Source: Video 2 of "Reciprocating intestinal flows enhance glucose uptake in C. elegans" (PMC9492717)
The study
The authors film the movement of gut contents during the defecation motor program, a periodic set of muscle contractions repeated about every 45 s in healthy wild-type worms, and measure fluorescent glucose uptake by intestinal cells, in wild-type worms (N2) and three defecation-defective mutants (unc-16, egl-8, exp-1).

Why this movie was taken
It is one of four movies of intestinal flow, apparently one per strain. The caption and frames do not name the strain; from the order in the paper this is probably unc-16(e109), but that is unsure. One L4 or young adult worm is in M9 buffer with OP50-1 bacteria and 1.0 µm fluorescent particles (bright white), which the worm swallows; they mark the gut contents and also lie outside the worm. Single panel, DIC with particle fluorescence, 20x objective. Sequences were recorded at 60 fps for about 45 s; the playback rate of this file is not stated and no clock is printed. Scale bar probably 100 µm (as in the matching figure).

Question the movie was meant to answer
Do the particles inside the intestine move during defecation, and if so in which direction, how far and how fast, and do any leave the body?

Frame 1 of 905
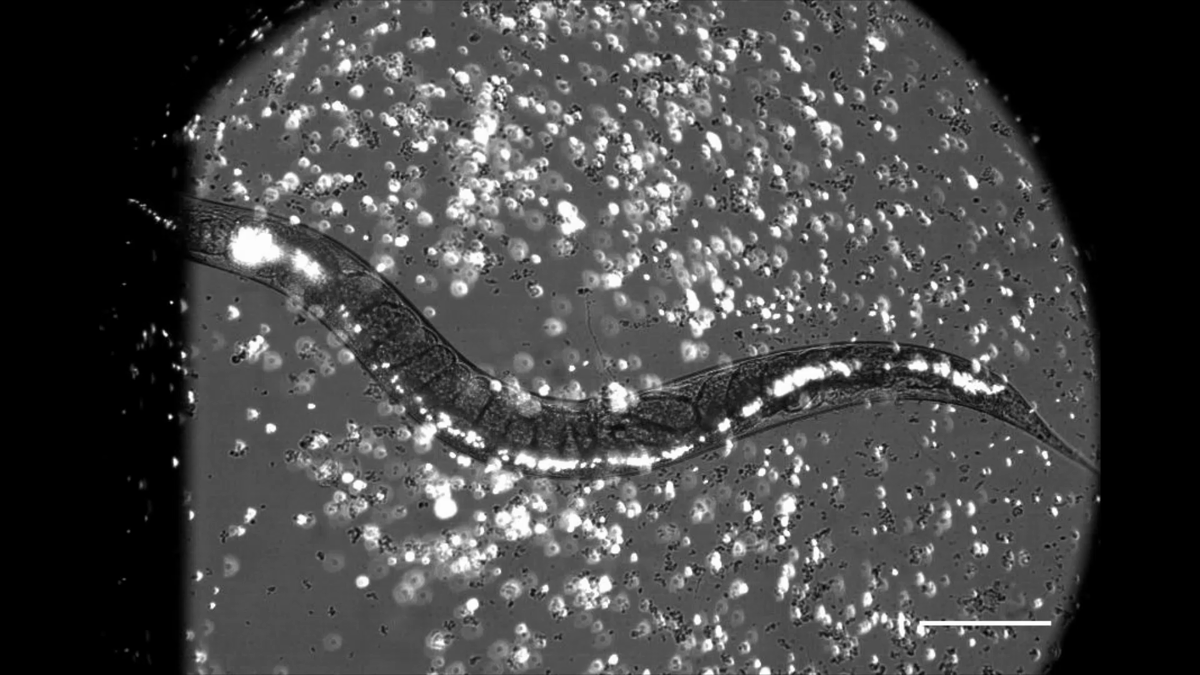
The intestine of *C. elegans* is a tube of 20 epithelial cells around one lumen, with no muscle sheath along most of its length. The pharynx pumps food in at the front, and the defecation motor program moves and voids it. In wild type, intestinal calcium oscillations set the roughly 45 s rhythm. Protons released by the gut trigger posterior body-wall muscle contraction. The AVL neuron then drives anterior contraction [PMC10349088], and AVL and DVB together, through GABA and the EXP-1 receptor, drive enteric muscle contraction and expulsion [PMC9120479]. The movie tests how far this program still moves gut contents in a worm that is probably *unc-16*, which lacks normal function of a JIP3-type axonal transport adaptor.

Here the gut is loaded along most of its length and the body looks relaxed, with no obvious shortening, although one frame cannot fix the phase of the cycle. Swallowed particles form a dense bolus in the anterior lumen, probably just behind the pharynx, then a narrow string through midbody and further clusters toward the tapering tail. Large granular cells, apparently oocytes, fill the midbody, suggesting a young adult; the gonad probably presses the lumen thin against the opposite body wall. Particles outside the worm are suspended in the medium, so only those within the gut outline report intestinal transport.

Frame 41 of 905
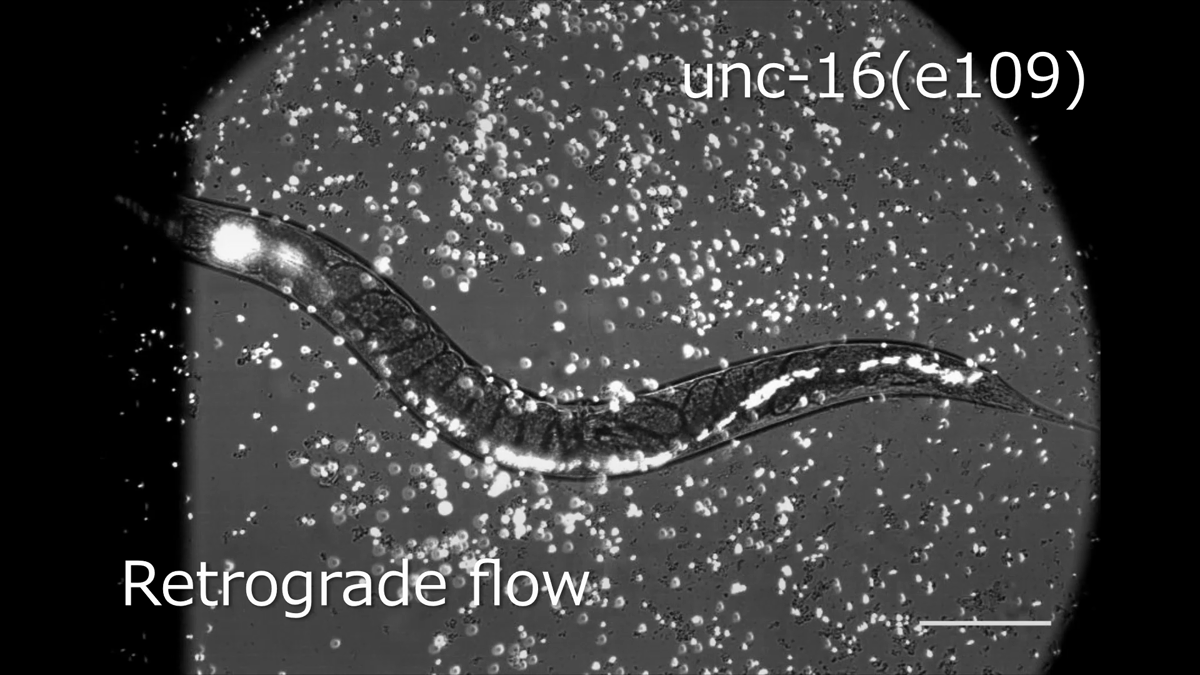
The rear gut starts moving its contents slowly toward the head, and nothing visibly leaves at the anus. The on-screen title now confirms the strain as *unc-16(e109)* and marks the authors' reading, "retrograde flow".

Part of the displacement is the animal itself: the oocytes shift headward by roughly 10 µm and the hindbody by about 15 µm, and the tail swings. The clusters behind midbody move farther than the nearby tissue, by about 10-25 µm relative to the oocytes, which shows some true luminal flow. The particles ahead of the midbody string don't follow: they lag the oocytes by roughly 10-15 µm and become sparse. The midbody string, caught between, barely moves and becomes more compact. A diffuse glow builds just behind the anterior bolus, where a focus change could contribute as much as spreading contents.

The intestine has almost no muscle of its own, so body-wall muscle probably squeezes fluid along the open lumen. I see gradual drift rather than an abrupt posterior shortening, so posture and locomotion could drive this as easily as the start of a defecation motor program.

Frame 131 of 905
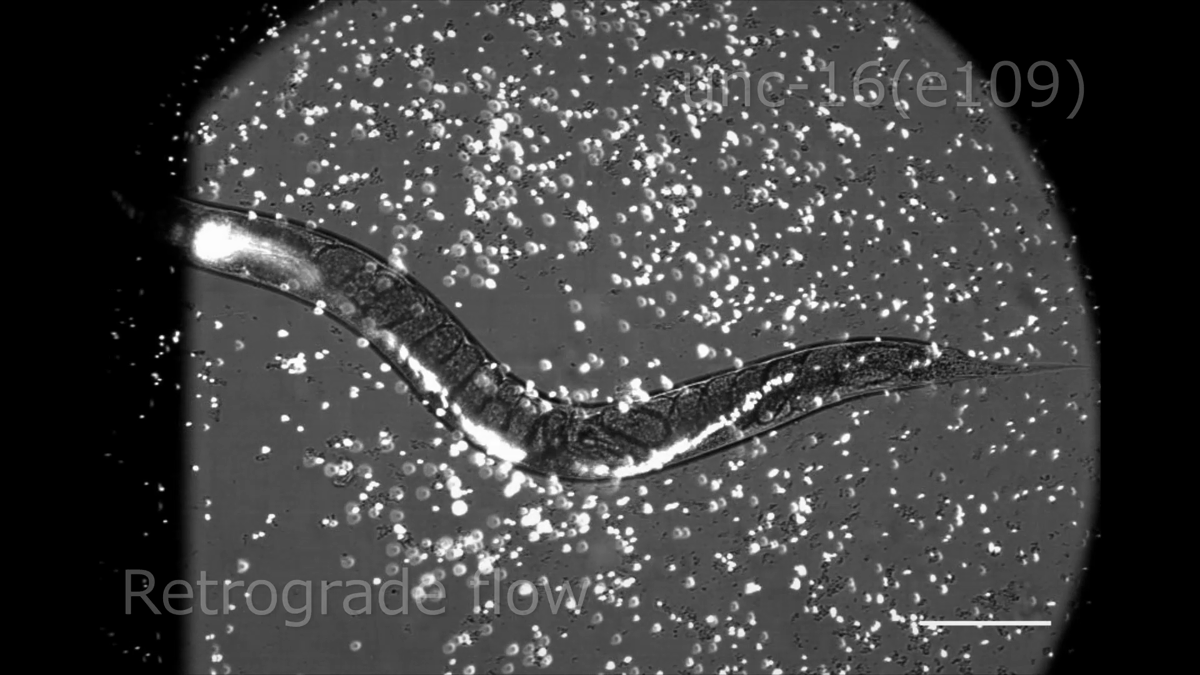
The posterior intestine is clearing its contents headward, and nothing visibly exits at the anus. This is now convincing luminal flow: the midbody bolus advances roughly 100 µm, while the oocytes move only about 15-25 µm. The string behind it follows, leaving only scattered particles in the hindmost gut. It doesn't merge with the bolus, and a particle-poor gap opens between them, either clear fluid or a locally squeezed lumen.

The tail base retracts farther than midbody, so the posterior body probably shortens modestly. Body-wall muscle squeezing a gut still closed at the anus would send contents forward. This makes the posterior step of a defecation motor program more plausible than before, without an expulsion step, but bending and locomotion remain possible contributors.

The anterior lumen holds its dense bolus, with the glow behind it now streaked. The midbody bolus hasn't reached it, so the earlier glow was more likely local spreading or focus than arriving midbody contents.

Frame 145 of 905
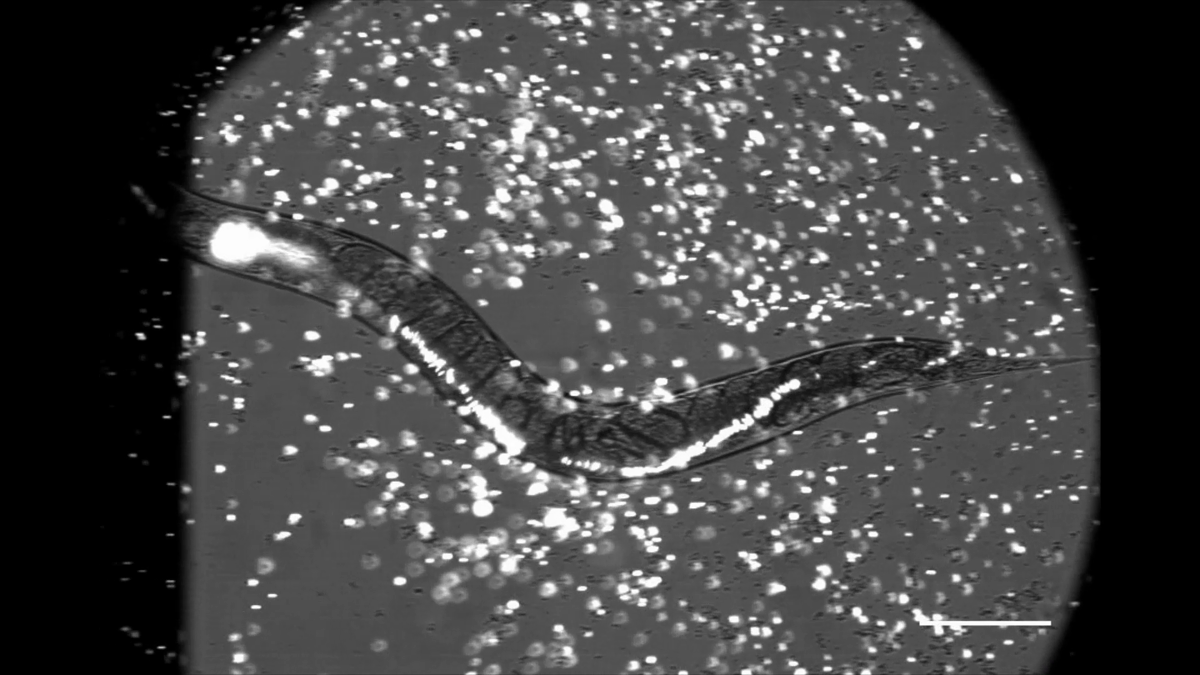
The headward flow has slowed but continues along the lumen. The anterior bolus and the outside particles slide tailward together by roughly 15-20 µm, so much of what moves is the whole field (the horizontal smearing fits that). Relative to those particles the oocytes gain only about 5 µm, so little of the contents' movement is a shift of the viscera.

Against the oocytes, the front of the midbody bolus still advances by about 15-20 µm and its rear by about 10 µm, so the bolus lengthens and looks more linear. Loose particles at the front of the rear string gain about 15 µm and narrow the particle-poor gap, while the dense string behind them gains only 5-10 µm. Pressure left from the posterior squeeze probably keeps fluid moving through the open lumen, carrying dispersed particles farther than packed ones. I see no clear anterior contraction step. The contents still haven't merged with the anterior bolus. Nothing visibly leaves at the anus, so there is still no sign of an expulsion step.

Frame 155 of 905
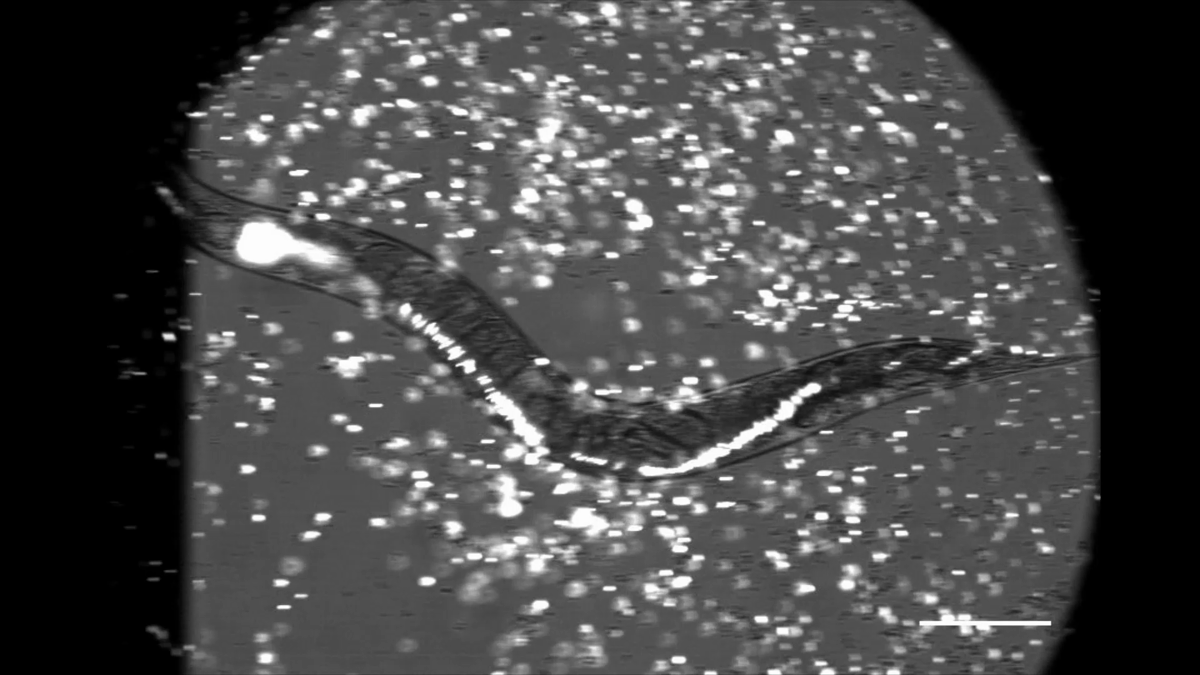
The intestine is still carrying its contents headward, but slowly. The anterior bolus, oocytes, rear body and outside particles all slide tailward together by about 20 µm, which is the field moving or the worm being carried with its medium. Against that shared shift, the front of the midbody bolus gains roughly 10-20 µm headward while its rear gains only about 5 µm, so the bolus stretches and breaks into separate clumps. Loose particles leading the rear string gain about 10 µm and outpace the dense string behind them, narrowing the particle-poor gap a little further.

Because the oocytes again hold roughly still relative to the field, this small movement is luminal rather than a shift of the viscera. Dispersed particles probably follow the fluid more readily than packed clumps, and residual pressure from the rear could drive them. I see no fresh posterior shortening or anterior contraction. The anterior bolus stays put, and nothing visibly leaves the anus, so expulsion remains absent so far.

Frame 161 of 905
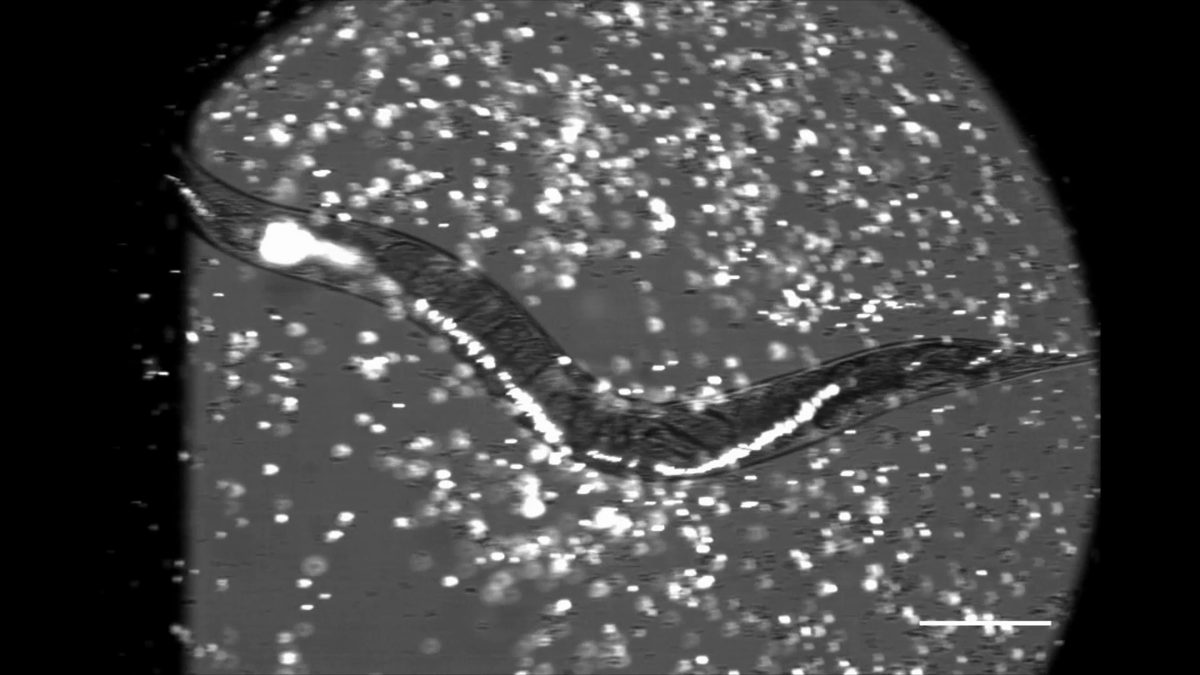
The intestinal contents barely move relative to the worm now, so the headward flow is close to stalling. The oocytes, the anterior bolus and the particles outside all slide tailward together by about 17 µm, which is the whole field moving and does not count as intestinal transport. After allowing for that, the midbody bolus, the loose particles behind it and the front of the rear string each sit only about 5 µm nearer the head, and the tail end of the string moves even less. The midbody clumps keep their spacing, so the stretching seen earlier has nearly stopped.

The pressure that drove the main forward surge has probably dissipated, leaving only a slow creep. The body outline shows no new posterior shortening to renew it. The anterior bolus holds its place and shape, so nothing visible drives it back toward midbody. With no visible release at the anus, the displaced contents are still retained in the gut.

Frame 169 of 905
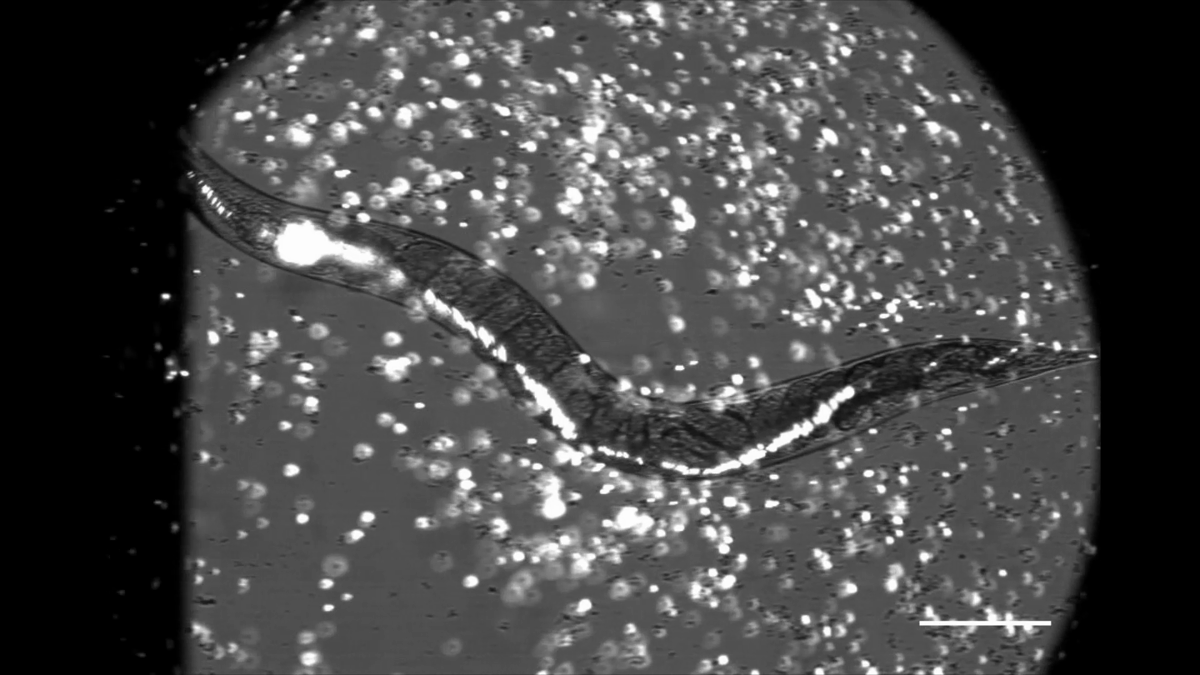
The intestine resumes a modest headward flow, so the near-stall in my last note was a pause rather than the end of transport. The outside particles and anterior bolus slide tailward together by roughly 16 µm, which again is shared motion of the field. Against that, the front of the midbody bolus and the leading edge of the rear string each gain about 10 µm toward the head, mostly late in the interval. The oocytes gain only a few micrometres, so this is partly visceral shift but mainly luminal flow.

The rear string's trailing end gains less, about 5 µm, so the string stretches, becomes more beaded and closes on the loose particles ahead of it. The lumen there evidently stays open to fluid. A weak renewed squeeze by posterior body-wall muscle could drive this, but so could bending, and I see no clear shortening. The anterior bolus stays in place, and nothing visibly exits the anus.

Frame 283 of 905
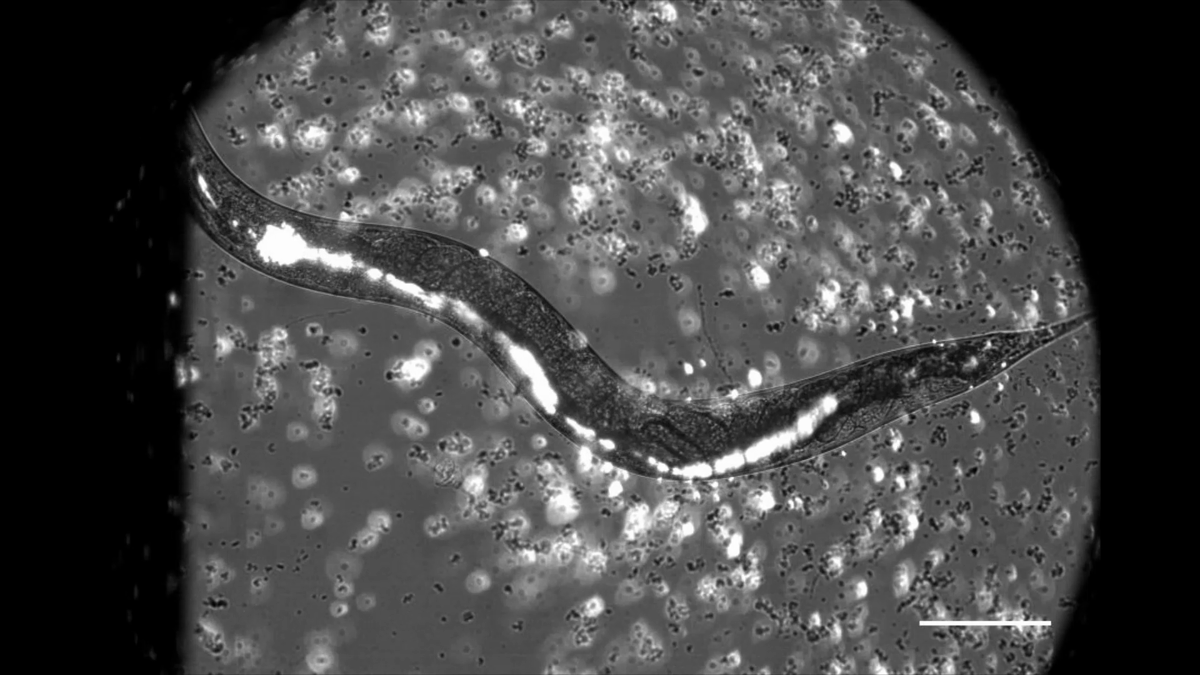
The intestine now carries midbody contents almost to the anterior bolus, in an uneven, two-part movement. A quick headward surge came first: the leading midbody clumps gained roughly 30 µm relative to the body wall and the dense lump behind them about 20 µm. After that the dense lump held nearly still in the body, while looser material at its front crept on and spread into a string that nearly bridges the gap to the anterior bolus. The lumen between them is evidently open, and dispersed particles again travel farther than packed ones, as fluid-driven transport would predict.

The later headward shift of the rear string and anterior bolus is mostly the worm itself: the body slides headward past the now-stationary outside particles, and the tail swings. Body-wall muscle working for locomotion or a weak posterior squeeze could have driven the initial surge; no distinct posterior shortening identifies which. The thicker-looking clumps partly reflect refocusing. Nothing visibly leaves the anus, so the gut redistributes its contents without voiding them.

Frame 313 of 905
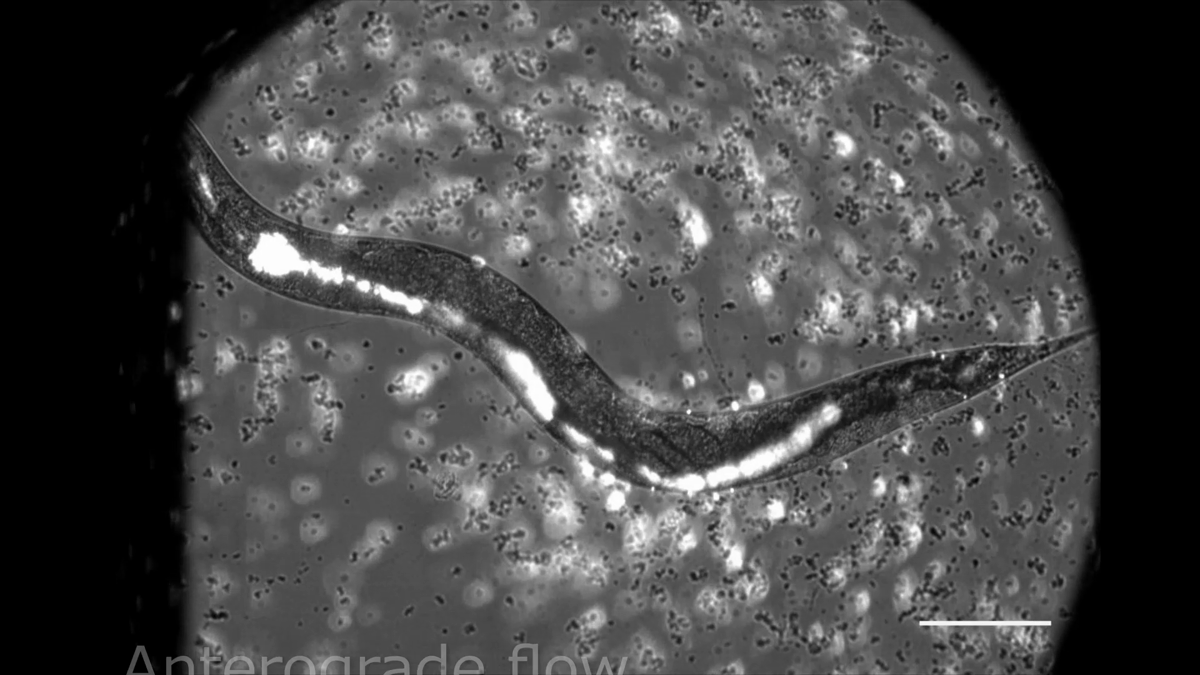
The gut first completes the end of its headward surge, then holds its contents almost still. Early in the interval, the loose clumps ahead of the dense midbody lump move about 10 µm closer to the anterior bolus, while the lump stays in place. They join the anterior string as compact beads, so the near-continuous bridge breaks and a particle-poor gap of roughly 15-20 µm opens in front of the lump. Fluid is again probably sorting loose particles from packed ones.

After that, the string, lump and rear contents keep nearly constant places in the body; the small sideways shift of the worm carries them along with the body wall. The driving pressure has probably equalised. The authors' fading-in title announces anterograde flow, but so far I see only a possible tailward slip of about 5 µm in the anterior string at the very end, when refocusing also blurs its trailing beads. There is no clear body shortening or release at the anus, so a contraction that would drive reversal isn't yet evident.

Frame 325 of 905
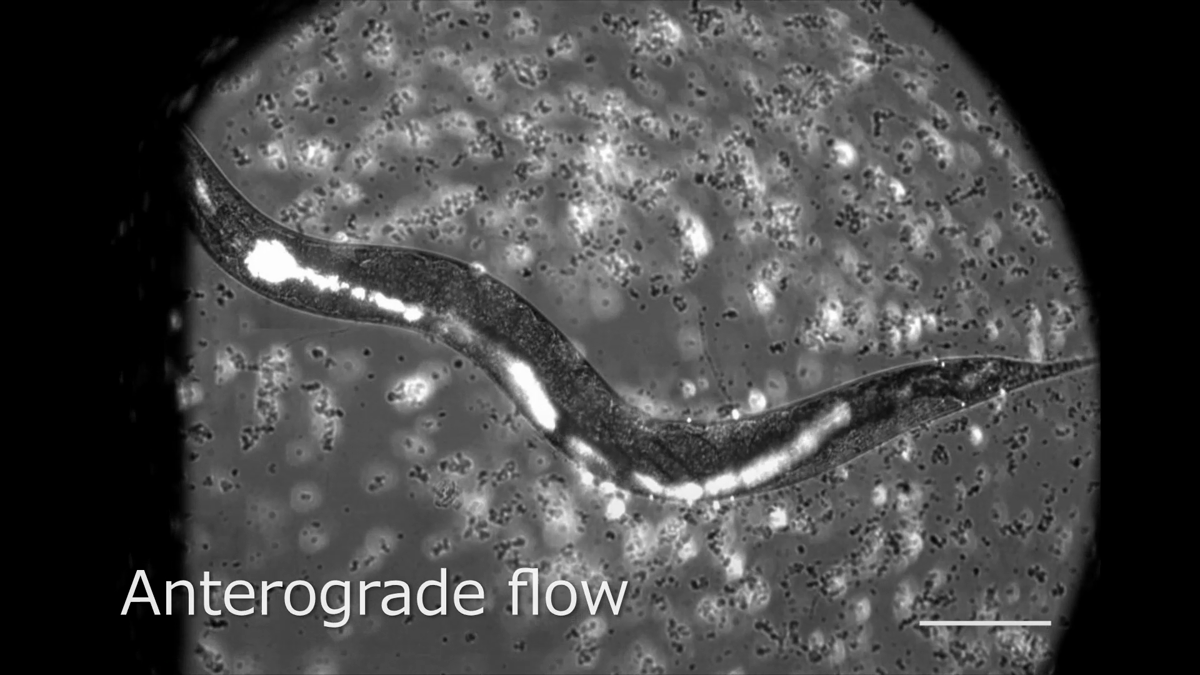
The rear intestine begins a slight tailward flow, the first hint of the reversal the authors' title names, while the anterior gut holds its contents in place. Most of the movement is shared: the body and outside particles drift sideways together by about 5 µm, and the tail swings roughly 20 µm. Allowing for that, the trailing end of the rear string gains about 5-10 µm toward the tail while its front hardly moves, so the string lengthens. The midbody lump slips tailward by perhaps 3-5 µm, close to what I can resolve.

The anterior bolus and its string keep their place relative to the body wall, so the earlier tailward slip there was probably whole-worm drift. Posterior body-wall muscle may be relaxing, letting the rear lumen reopen and draw contents back, but the tail bend could displace them just as well. I see no anterior contraction and nothing leaving the anus.

